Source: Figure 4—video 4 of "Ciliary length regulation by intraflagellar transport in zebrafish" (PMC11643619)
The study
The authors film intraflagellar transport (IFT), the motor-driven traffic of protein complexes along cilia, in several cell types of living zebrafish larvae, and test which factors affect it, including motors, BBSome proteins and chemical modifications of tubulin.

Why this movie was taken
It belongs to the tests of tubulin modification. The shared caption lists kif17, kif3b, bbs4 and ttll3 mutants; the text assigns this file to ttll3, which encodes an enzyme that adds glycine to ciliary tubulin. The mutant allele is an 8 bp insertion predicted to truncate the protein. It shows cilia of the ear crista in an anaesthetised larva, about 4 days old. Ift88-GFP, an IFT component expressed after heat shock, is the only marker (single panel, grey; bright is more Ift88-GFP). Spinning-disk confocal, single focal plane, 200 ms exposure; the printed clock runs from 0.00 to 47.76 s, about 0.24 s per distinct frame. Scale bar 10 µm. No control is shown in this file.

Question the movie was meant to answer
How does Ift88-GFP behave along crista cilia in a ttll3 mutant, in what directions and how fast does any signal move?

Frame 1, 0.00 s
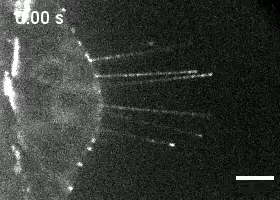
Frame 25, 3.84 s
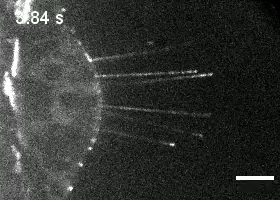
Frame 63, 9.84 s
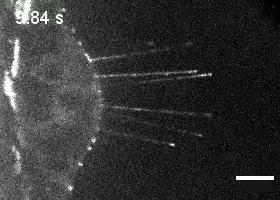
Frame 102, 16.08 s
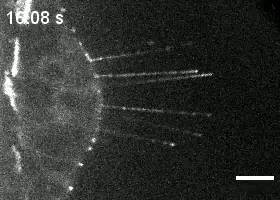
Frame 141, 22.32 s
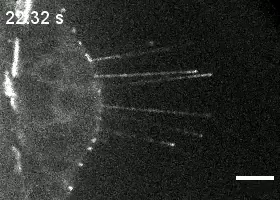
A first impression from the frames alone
Both transport directions are fast by a similar factor. In this larva, outward Ift88 trains run at about 0.8-0.85 µm/s and inward ones at about 1.8-1.9 µm/s. The notes' measurement of the study's crista movie without a named mutation gave about 0.5 and 1.2 µm/s. Both directions are therefore higher by about 1.5-1.7 fold, and the inward/outward ratio stays near 2.2-2.4. A change confined to one motor should alter one direction and change the ratio. A shared factor points to temperature, larval state, acquisition timing or a track property that affects both motors. Reduced glycylation of the axoneme is one possible track property, but one larva cannot separate these explanations.

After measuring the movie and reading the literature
One ttll3 fish's cilia traffic runs fast
In one ttll3-mutant zebrafish, protein traffic in ear cilia ran about 1.5 times faster both outward and inward than in one unmutated example fish, but the paper's pooled data show no speed-up in the mutant, and about half of the gap arises because the example is slow rather than because the mutant is fast.

The tests that would name a cause (siblings filmed together, imaging temperature, raw time stamps) cannot be run here. What follows separates what was seen from what is inferred.

Seen. Intraflagellar transport moves protein trains outward on kinesin-2 and inward on dynein-2. In one ttll3-mutant larva, outward speed was about 0.8 µm/s in 6 of 6 cilia and inward speed about 1.9 µm/s (6 of 6 by the segment method, 5 of 6 by the spectrum method, the sixth being too dim). In one unmutated example larva the values were about 0.5-0.55 and 1.1-1.2. The fold is 1.5-1.6 in both directions and the inward/outward ratio is 2.28 against 2.22. Scale bars, lengths and optical widths rule out a gross spatial error. The first reader's numbers are right.

Where the gap comes from. The paper's pooled crista means are 0.68 and 1.55 µm/s over 17 larvae. About half of the gap is the example lying below them and about half is the mutant larva lying above. Of five other crista movies none is as fast; the bbs4 movie is as slow as the example.

Is it ttll3? The paper's pooled ttll3 speeds overlap control; outward speed is slightly lower (P=0.0021) and inward speed is unchanged. That speaks against glycylation loss speeding both motors. I could not read the table giving the number of ttll3 larvae.

Is it the clock? Figure 3A's time bar for the example implies 0.196 s per frame, its movie clock 0.24 s, while Figure 4A agrees with 0.24 s. If the Figure 3A bar is right, the excess falls to about 1.25-fold. It cannot explain everything, and a further test leaned against a clock error as the whole cause: trains per frame were about equal in the two movies and spacing was 1.6-1.7 times wider in the mutant, whereas a wrong clock should leave spacing equal. That test rests on 4 to 15 peaks per cilium and undercounts in noisy data, so it is weak.

Inferred. A larva-wide or session-wide factor such as temperature or state is the best reading, about 70%. No recording temperature was found. The mutant larva being the fastest of six would happen by chance one time in six. The claim covers one larva against one. The reader's rejection of a one-motor cause stands; the shared cause remains unidentified, and a ttll3 effect is unlikely (about 5%).

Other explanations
(1) Time-scale error in the example as part of the gap: about 35%. For: Fig 3A bar; corrected values (0.67/1.49) near pooled means. Against: both clocks read 0.24 s; Fig 4A's bar gives 0.236 s (assuming its kymograph has 100 frames like the mutant files); bbs4 is as slow with the same clock. (2) Clock error as the whole gap: about 5%. It predicts equal spacing and unequal flux per frame; the reverse was found. Weak test: few peaks, and in noisy synthetic data the count saturated (true 0.10 read as 0.064), so the noisier ttll3 flux may be undercounted. (3) Temperature or physiological state: the likely form of the best explanation, not separable; no recording temperature was found in the text. (4) Loss of glycylation speeds both motors: about 5%. Against: pooled anterograde is slightly lower, P=0.0021, retrograde ns. For: this larva is 1st of 6. (5) One-motor change: unlikely, ratio unchanged. (6) Spatial scale, tilt, cilium length: unlikely.

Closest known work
Nearest: PMC11643619 (source; opened): same allele and cell type, pooled data, no speed gain. Left as new: only that this one larva is fast in both directions by one factor, and the time-bar conflict. PMC11244163 (opened, passages): Chlamydomonas ttll3 null, normal levels of several IFT proteins and normal regeneration; no IFT speed-up in the passages read. PMC11148470 (opened, passages): Leishmania IFT speed depends on beating, with an ATP-competition argument; different organism and cause. Abstract only: PMC7652414 (motor swap slows anterograde IFT about 2.8-fold), PMC11770126 (loss of detyrosination causes train stoppages).

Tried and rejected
My first submission called the gap mostly an artefact of a slow, mistimed comparator. Withdrawn: only about half the gap is the comparator, bbs4 is equally slow, and the flux test went, weakly, against a clock error as the whole cause. Duplicate frames: same every-third-frame pattern in both compared files. Scale, length and PSF width as cause: rejected. Half-movie estimates: retrograde scatters 1.66-2.18 in measurable ttll3 cilia; those of 100-frame files hit a window edge and were discarded.

